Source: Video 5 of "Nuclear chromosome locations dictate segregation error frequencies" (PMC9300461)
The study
The authors ask whether all human chromosomes are equally likely to be mis-sorted when a cell divides, and whether a chromosome's place in the nucleus before division matters. They use single-cell DNA sequencing, chromosome labelling and live imaging.

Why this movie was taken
To follow individual chromosomes through division in an undisturbed cell; a separate movie shows a drug-treated cell. The cell is a human RPE1-hTERT cell (untransformed line) stably expressing CENPA-GFP, which marks centromeres/kinetochores, and Centrin1-GFP, which marks centrosomes. Both carry GFP, so both appear as white spots in the single greyscale panel. Low doses of DNA and tubulin dyes were added in these experiments; whether either contributes to the signal shown is not stated. Six planes 1 µm apart were taken every 20 s; the display is probably a projection, but this is not stated. The printed clock runs from 0 to 1400 s. Scale bar 5 µm.

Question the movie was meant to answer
How do individual chromosomes move during an undisturbed division, and does their movement depend on where they start relative to the nucleus and the two centrosomes?

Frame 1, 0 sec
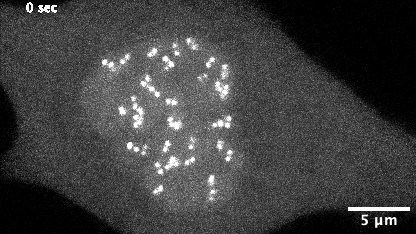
This RPE1 cell has replicated its chromosomes and is on the verge of dividing, most likely in late prophase or just at nuclear envelope breakdown. CENPA-GFP, the histone variant that specifies where kinetochores assemble, lights up many spots as close doublets roughly half a micrometre apart, as expected for sister centromeres still held by cohesin. They remain dispersed across a nuclear-sized region about 11–13 µm across, some at its rim and others apparently inside, though a projection would make centromeres on the upper or lower surface look central. No plate has formed, and the cell is still spread rather than rounded. The envelope itself is unlabelled, so I cannot tell whether it is intact.

Centrin1-GFP marks the centrioles within the two centrosomes, but these share the GFP signal and cannot yet be told confidently from centromeres; their movement should help identify them.

In human cells generally, microtubules from the separated centrosomes capture kinetochores once the envelope opens, and motors and microtubule dynamics bring the chromosomes to the spindle equator. Sisters separate after the checkpoint is satisfied. This undisturbed cell lets us ask whether a chromosome's starting place, central, peripheral or behind a pole, shapes that journey. These scattered positions are the baseline.

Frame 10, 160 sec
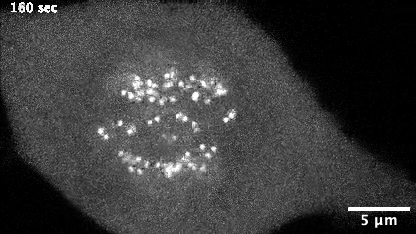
The cell has entered prometaphase, and its chromosomes are being gathered around a young spindle. Diffuse signal that filled the nuclear outline fades over the first 80–100 s while the cytoplasm brightens slightly, as expected if the envelope opens and soluble GFP leaks out. The outermost centromeres move inward while the middle partly clears. By 120 s many line two flanks, and by 160–180 s these are two bands about 6 µm apart, with a few centromeres still between them.

This is not anaphase: close sister doublets persist within each band, and minutes earlier the centromeres were scattered. Two bright doublets at opposite sides, traceable back to the nuclear rim, are probably the Centrin1-GFP centrosomes; they move apart from about 7.5 to 10.5 µm. If so, the bands run alongside the pole-to-pole axis, consistent with chromosomes surrounding the spindle, as in the prometaphase ring or rosette of other human cells.

In other human cells dynein drives rosette formation along the sides of microtubules [PMC5832872], and a contracting perinuclear actomyosin network pushes peripheral chromosomes inward [PMC13258745]; either could act here. Growing microtubules and chromokinesins on the arms probably push others out of the spindle's core.

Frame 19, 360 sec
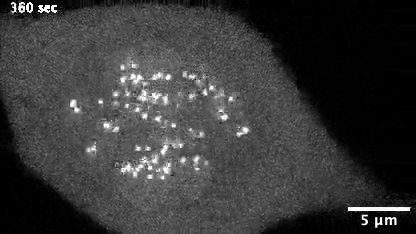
The cell is lengthening its spindle and starting to sort chromosomes within it, still in prometaphase. The two bright doublets keep moving apart, from about 10.5 to nearly 14 µm, while the line between them tilts by about 16°. This strengthens their identification as the Centrin1-GFP centrosomes; outward sliding of antiparallel microtubules by kinesin-5 probably contributes.

The two flanking chromosome bands loosen, mainly from 240 s, and more centromeres lie between them. Many sister pairs now lie roughly parallel to the pole-to-pole axis, some about 0.8–1 µm apart compared with roughly half a micrometre at the start. That suggests sisters are attaching to opposite poles and being pulled against cohesin, though GFP cannot show the attachments.

Progress is uneven. One doublet at the end of a band moves about 2 µm outward between 180 and 280 s, at first alongside its separating centrosome, and remains on the polar side; other centromeres linger near both poles. These may be attached to one pole only. No compact plate exists yet.

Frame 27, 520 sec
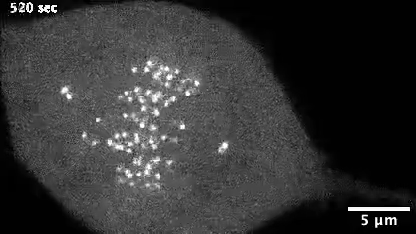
The chromosomes are now congressing into a metaphase plate, though a few stragglers keep the cell in prometaphase. Between 360 and about 440 s, the centromeres spread toward one pole retreat to the equator and the gap between the two bands fills in. By 520 s most CENPA spots form one loose belt across the spindle, about 10 µm long and 4–5 µm wide, with outliers on both sides.

The centrosomes reach their widest spacing, about 14.4 µm, near 420 s and then settle to about 13.6 µm while their axis tilts another 10°. Spindle elongation has therefore stopped, probably as outward sliding is balanced by inward forces.

One sister pair beside a centrosome travels about 2 µm toward the plate between 440 and 500 s, its sisters aligned roughly with the spindle. That alignment suggests newly gained attachments to the far pole; in other RPE1 cells CENP-E starts such movements by promoting end-on attachment rather than mainly by carrying the chromosome [PMC12540835]. Near the opposite pole, another pair hardly advances and remains about 4 µm from its centrosome. Polar chromosomes thus align late and unevenly, and such unattached or poorly attached kinetochores would normally keep the checkpoint active.

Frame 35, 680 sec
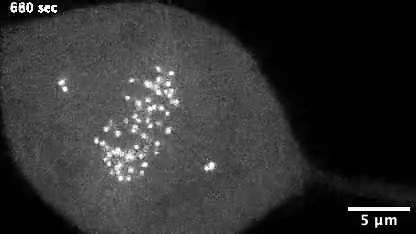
The cell has nearly completed congression and is at or very close to metaphase. The straggling sister pair on the side of one pole hangs back until about 600 s, then reaches the belt by roughly 620 s, although its dim signal makes exact tracking uncertain. CENPA centromeres now span about 5 µm along the spindle, down from about 7 µm with stragglers, and are centred midway between the centrosomes. Late end-on attachment to the far pole probably brought the pair in.

The centrosomes stay about 13.5 µm apart while the spindle turns another 10°, one pole moving roughly 2 µm and the other much less. The plate turns with them, behaving as one mechanically coupled unit; cortical dynein pulling on astral microtubules is a likely driver.

The plate remains uneven, with some centromeres toward either pole, perhaps through chromosome oscillation. No sister sets have separated, so anaphase has not begun; GFP cannot show whether the checkpoint is satisfied.

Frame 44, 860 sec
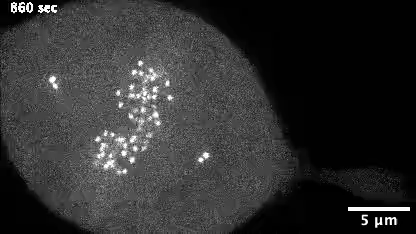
The cell is holding in metaphase, with its spindle balanced and the plate still tightening. The CENPA centromeres now span about 4 µm along the spindle instead of about 5, remain centred between the poles, and no straggler lies near either pole. A centromere sitting on the side of one pole at 720–740 s is back near the belt by about 780–800 s; another protrudes on that side around 820 s and is back by 860 s, as expected if bi-oriented chromosomes oscillate while their kinetochore microtubules grow and shorten.

The plate is not flat: from about 740 s its middle bows up to 1 µm toward one pole, most obviously at 840–860 s, perhaps because neighbouring chromosomes drift together.

The centrosomes stay about 13.5 µm apart. Their axis completes its turn by about 760–800 s, some 4° beyond its 680 s angle, then swings back about 7° by 860 s, so the cortical pulls are probably nearly balanced. Each pole shows two spots about half a micrometre apart, fitting a centriole pair labelled by Centrin1-GFP.

Sister sets have not separated, so cohesin presumably still holds; checkpoint status remains unseen.

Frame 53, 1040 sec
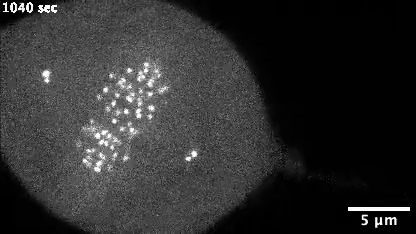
The cell is still in metaphase, holding its chromosomes at the equator while it finishes rounding up. The centrosomes stay about 13–13.5 µm apart and their axis only rocks, by about 6°. The CENPA belt remains about 4–4.5 µm deep along the spindle and centred between the poles, so the tightening has levelled off. That depth probably combines stretched sister pairs with chromosomes oscillating out of step.

The bow noted at 860 s relaxes gradually between about 920 and 1000 s, leaving a straighter belt roughly perpendicular to the spindle. Individual chromosomes therefore keep adjusting locally, probably through growth and shortening of their kinetochore microtubules, while overall forces stay balanced.

The cell's tail-like extension shrinks to a stub and thin thread, consistent with retraction of an old adhesion, though part may have left the imaged planes. Spindle and plate drift together by about 0.8 µm away from it.

No stragglers and no gap between sister sets are visible. Cohesin presumably still holds, but the frames cannot show whether the checkpoint is satisfied.

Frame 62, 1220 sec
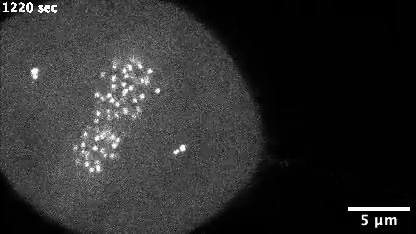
The cell is still in metaphase, with sister chromatids presumably held by cohesin under balanced tension. The centrosomes remain about 13.3 µm apart and their axis rocks by only about 5–6° before returning close to its starting angle. The CENPA belt varies between about 4.5 and 3.5 µm deep, tightening from 1140 s, and stays within about half a micrometre of the midpoint between the poles.

Within that balance, individual chromosomes keep moving. The belt fills more evenly around 1100–1120 s, then regroups into two clusters by 1200–1220 s. The narrow gap between them runs roughly along the spindle axis, whereas separating sisters would open a gap across it, so this is not anaphase. Microtubule bundles between chromosome groups may produce it, or the projection of a partly hollow plate. From 1160 s one centromere sits slightly beyond the belt on one pole's side, within the range expected for oscillation.

Spindle, plate and cell edge shift together by roughly 0.6–1 µm as the old adhesion thread nearly disappears, suggesting whole-cell movement with retraction. The cell has held an aligned plate for about nine minutes; its checkpoint status remains unseen.

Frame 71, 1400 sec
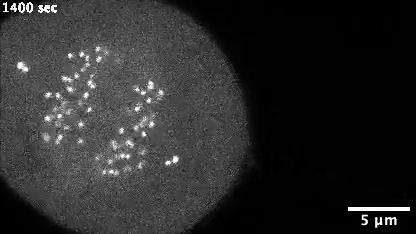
The cell has entered anaphase after roughly 11 minutes with an aligned plate. The CENPA belt is tight until 1300 s, loosens along the spindle by 1320–1340 s, spreads to about 6 µm by 1360 s and shows a gap across the spindle at 1380–1400 s, unlike the earlier gap along it. By 1400 s two centromere sets lie nearly 6 µm apart, each facing one centrosome.

Such near-synchronous parting presumably reflects checkpoint satisfaction and APC/C-triggered separase cutting cohesin, though none of these is labelled. The sets move about 1.5–2 µm nearer their poles, fitting anaphase A, as kinetochore microtubules shorten. The centrosomes first draw together slightly, from 13.2 to about 12.7 µm, then reach about 14 µm by 1400 s, indicating that anaphase B has begun; midzone sliding and cortical pulling probably contribute.

The parting is not perfectly even. At 1400 s one centromere lies almost midway between the poles, about 2.4 µm behind the nearer set, and one or two others trail that set by about 1.6 µm. They may be slow movers or a lagging chromosome held by faulty attachment; they cannot be linked to the earlier polar stragglers. Only about 30 spots per set resolve, of 46 expected in a normal cell, so equal sorting cannot be proven. No furrow is visible yet.

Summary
This RPE1 cell sorts its chromosomes by coupling their kinetochores to a spindle whose microtubules and motors move them, while cohesin presumably holds sisters together. At 0 s, paired CENPA centromeres are scattered through the nuclear region. Diffuse nuclear signal fades over the next 80–100 s, suggesting envelope breakdown, and by 160–180 s the centromeres flank the young spindle in two bands. The Centrin1 centrosomes separate from about 7.5 to 14 µm by 360 s, as many sister pairs align with the spindle and widen, consistent with bi-orientation. Most centromeres form a loose equatorial belt by 520 s, and the last visible polar straggler joins by about 620 s. From 680 s, the cell maintains metaphase: pole spacing stays near 13.5 µm while the belt settles to about 4 µm deep and chromosomes keep adjusting locally. Sister sets loosen at 1320–1340 s, open a gap by 1380 s and lie nearly 6 µm apart at 1400 s. They move poleward as the spindle re-elongates, fitting anaphase A and early B. At least one centromere still lies between the sets when the movie ends.

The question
The movie answers partly. It shows that chromosomes take different routes: most gather beside the spindle (160–180 s) and reach the equator by 520 s, while a few linger near the poles (360 s). One pair moves about 2 µm plateward at 440–500 s; another waits until about 620 s. Position relative to the centrosomes therefore goes with late alignment, in keeping with a role for location. Dependence on the starting nuclear position is not established: these stragglers were not securely traced back to 0 s, depth may be flattened, and chromosomes are unidentified. About 11 minutes pass between the last alignment and anaphase. In the companion cell given the Mps1 inhibitor Cpd-5, which weakens the checkpoint, the sets part at about 700–740 s with chromosomes still near a pole, and one centromere lags. Waiting probably protects late aligners here, but the centromere near the midline at 1400 s could be a slow mover or a laggard, its history is unknown, and one cell cannot exclude raised error risk.

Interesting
First, the spindle axis turns about 40° between 180 and 760 s, then rocks by 5–10° while the cell rounds and its tail retracts. Cortical dynein may orient it using adhesion cues. The rotation is clear, the cause a guess; micropatterned cells or dynein–NuMA disruption would test it.

Second, the plate bows (740–920 s), straightens (by 1000 s) and later shows two clusters parted along the spindle axis (1200–1220 s), near where it was thin at 820–900 s. Neighbouring chromosomes may move together, perhaps through shared bridging fibres, or projection may mislead. I am moderately sure of the rearrangement, not its mechanism. Three-dimensional tracking with labelled microtubules, then bridging-fibre cutting, could test coupling.

Third, pole spacing dips from 13.2 to about 12.7 µm around anaphase onset before reaching 14 µm. Forces might rebalance before midzone sliding dominates, but spindle tilt could shorten the apparent distance. Confidence is low; three-dimensional pole tracking in many cells, aligned to sister separation, would decide.

